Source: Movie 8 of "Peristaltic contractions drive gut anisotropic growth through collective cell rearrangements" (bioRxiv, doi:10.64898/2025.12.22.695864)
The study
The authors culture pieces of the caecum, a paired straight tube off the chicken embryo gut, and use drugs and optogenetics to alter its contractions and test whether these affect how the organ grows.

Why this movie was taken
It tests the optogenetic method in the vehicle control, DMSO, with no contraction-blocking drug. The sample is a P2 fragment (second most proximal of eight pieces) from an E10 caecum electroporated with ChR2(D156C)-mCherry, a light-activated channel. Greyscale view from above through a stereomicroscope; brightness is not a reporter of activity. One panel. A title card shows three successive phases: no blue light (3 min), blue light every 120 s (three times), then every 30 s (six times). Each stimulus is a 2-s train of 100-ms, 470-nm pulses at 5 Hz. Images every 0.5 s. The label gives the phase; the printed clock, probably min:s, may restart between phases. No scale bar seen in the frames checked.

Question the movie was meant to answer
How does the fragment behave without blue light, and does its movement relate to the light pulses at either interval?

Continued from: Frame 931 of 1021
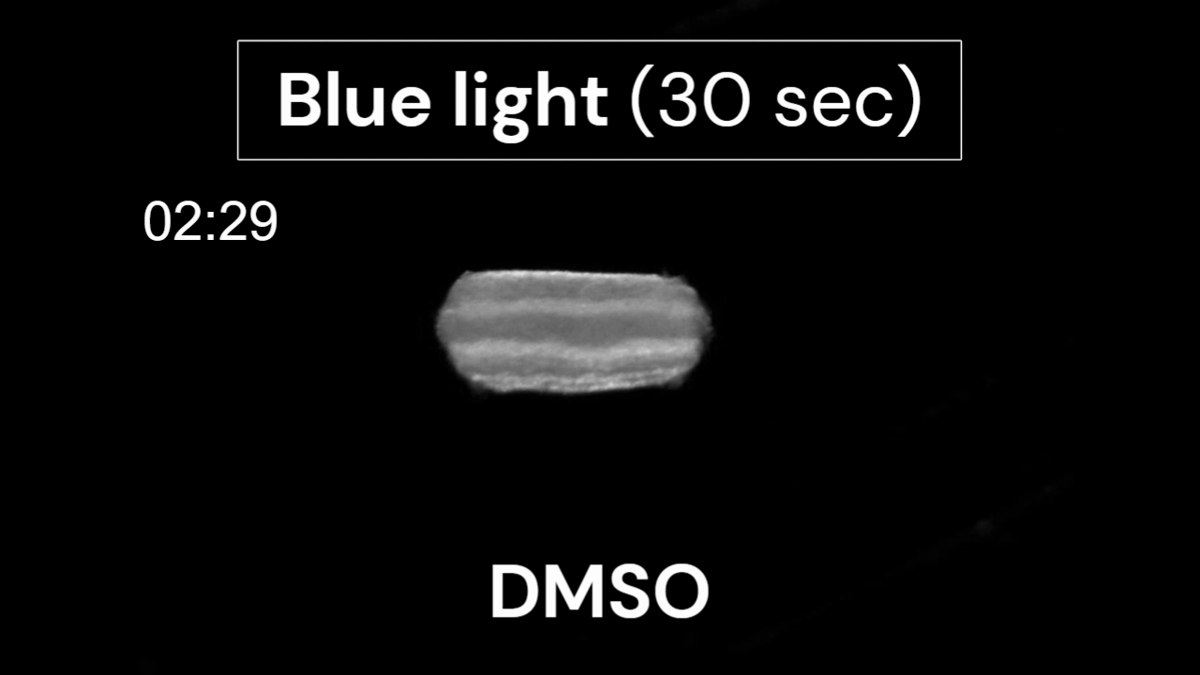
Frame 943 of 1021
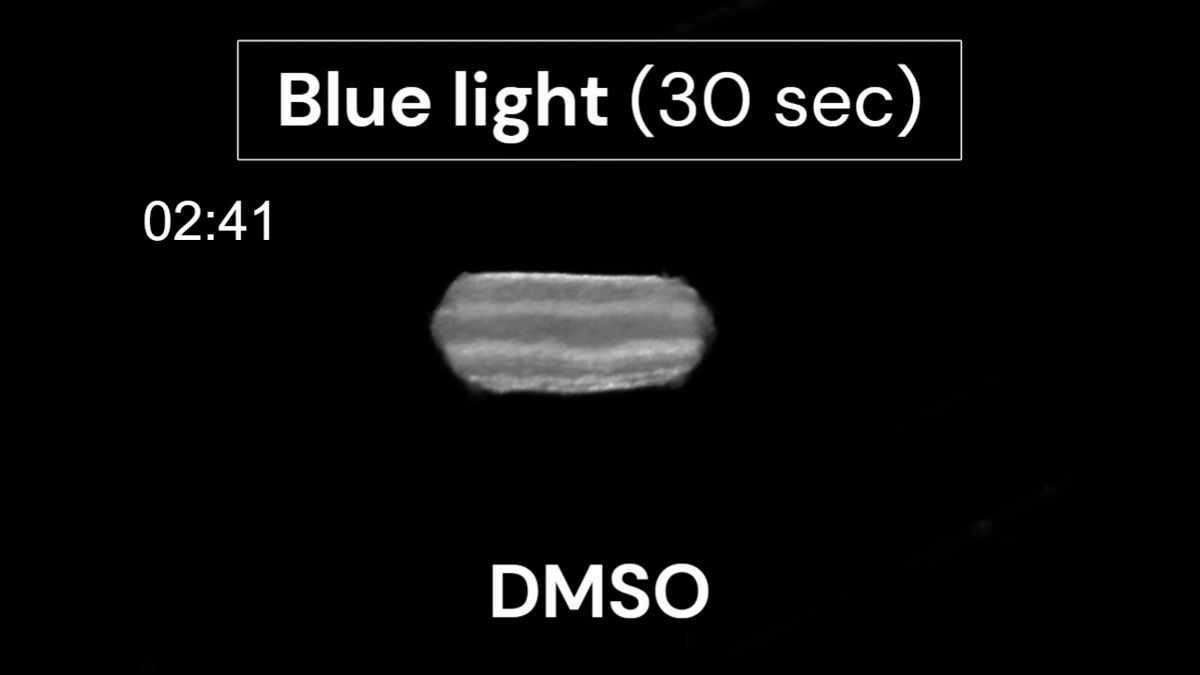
The fragment's muscle contracts as a whole tube to the sixth and last train too, so all six trains at 30 s evoke a response, but this one is the weakest and briefest. The tube has not lengthened at 02:31, then is about 9% longer and 4% narrower at 02:33, with one margin drawn in: 14% above rest, against 19% for the first train. Extra length falls to about 10% by 02:37 and 7–8% by 02:41, whereas the first train still held nearly 14% at the same delay.

Peaks have therefore fallen at every train of this phase. A late start alone cannot explain it, because that would leave the tube longer, not shorter, at the later views. Partial ChR2(D156C) desensitisation or incomplete L-type channel recovery probably shortens the calcium rise, so the muscle relaxes sooner; length cannot separate these. The slower onset, present since the second train, may reflect slower recruitment, or a small, growing offset between label and exposure.

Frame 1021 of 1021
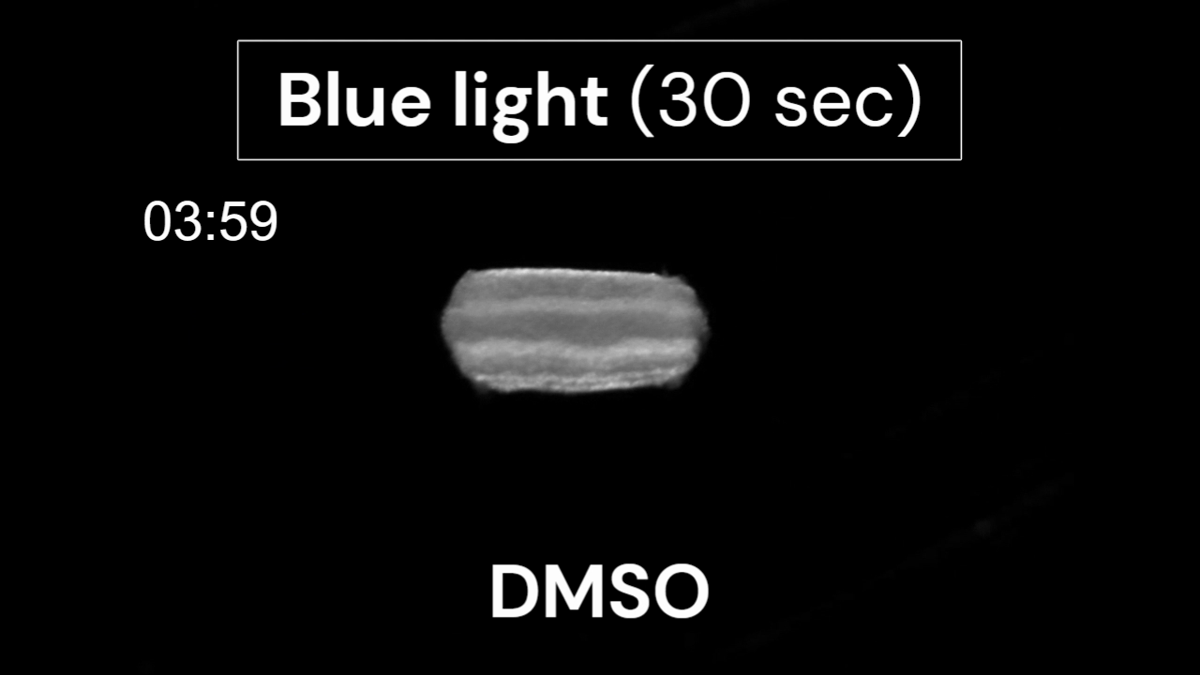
The fragment's muscle relaxes after the sixth train and stays relaxed, so the contractions stop when the planned light stops. Extra length falls from about 7–8% at 02:41 to roughly 5% by 02:55, then creeps to between 1 and 2% by 03:59, while the tube widens by about 3%.

A 30-s rhythm carried on by the tissue itself would have made the tube longer near 03:03 and 03:33, but it keeps settling. This matches the long light-free wait before the 30-s phase: nine trains evoked nine whole-tube contractions, and none is seen without a train. The slow travelling waves of the baseline have not returned either, so spontaneous peristalsis is still silent some 90 s after the last train.

The length left 90 s after the last train is the same as after single trains, within measurement error. Closely spaced trains therefore leave no visible extra tone, and the slow tail probably reflects tissue recoil or calcium clearance common to every cycle.

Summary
The caecum fragment's muscle contracts when its cells depolarise, calcium probably enters through L-type channels and actomyosin shortens. ChR2(D156C) lets light supply the depolarisation all along the wall, and coupling probably joins the cells. Without light, the muscle made slow peristaltic waves: shallow rings, 3–5% narrower than the tube, that started at one end and took about 30–40 s to cross. Five were seen in 3 min, all in the same direction, passing any one place about 30–55 s apart. In the 120-s phase (clock restarted), the whole tube contracted at once within seconds of 00:00, 02:00 and 04:00. It lengthened by about 15–19% and narrowed by 6–8%, then relaxed almost fully before the next train. About 2 min of live recording without light followed 05:59, although the clock was hidden, and nothing contracted. In the 30-s phase (clock restarted again), the tube contracted in all six cycles, from 00:00 to 02:30. Each started from about 5–6% residual length after the first, and peaks fell steadily from 19% to 14% above rest. Tone did not build up. After the last train the tube relaxed to within 1–2% of rest by 03:59. The spontaneous waves did not return at any time after the first train.

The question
Answered for this fragment. Unstimulated muscle made travelling waves (frames 121, 250, 280, 301). Under light, whole-tube contractions followed all nine trains: three at 120 s (frames 313, 433, 553) and six at 30 s (frames 811, 841, 871, 901, 931, 943). None occurred between trains, in the light-free wait (frames 664, 751, 781) or after the last train (frame 1021). The movement therefore follows the light at both intervals, and it differs in form as well as timing from the spontaneous waves. The study's companion movies supply controls. Four ChR2-free fragments silenced with Ani9 did not move with light. ChR2-carrying tissue in Ani9, with no spontaneous waves, contracted to all nine trains. A direct light or heat effect is therefore unlikely. Untreated ChR2-free fragments kept contracting, mostly at their own times, though one contracted near several trains, so untreated tissue can coincide with light by chance.

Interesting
1. The tube lengthens as it narrows, and length times width squared stays constant to about 0.2% between rest and peak, so circular muscle probably squeezes a constant volume. Each contraction thus stretches the tissue along its axis. In other chick gut, circular contractions are known to strain the wall lengthwise (PMC8206791). I am sure of the lengthening and fairly sure of the cause. Test: track epithelium and muscle in cross-section, and ask whether holding length fixed changes growth.

2. Spontaneous waves stop at the first train and stay absent, even 4 min after the third. Lingering ChR2(D156C) current, with a time constant near 76 s (PMC10245550), could silence pacemaking early but should be nearly gone by then; a lasting reset or run-down is also possible. Light itself is an unlikely cause, because ChR2-free fragments keep contracting. I am sure of the silence, unsure of the cause, since other untreated fragments can rest for over 2 min. Test: image calcium in pacemaker and muscle cells, with a no-light time control and a faster-closing channel.

3. At 30 s the contractions become smaller, briefer and slower to start with each train, whereas at 120 s they do not. The same decline appears in the companion fragment in Ani9. Channel desensitisation or incomplete L-type recovery could cause it. I am sure of the decline, unsure of the cause; the late start could partly be an offset between label and light. Test: give longer series while recording calcium, photocurrent and force, and vary light intensity.

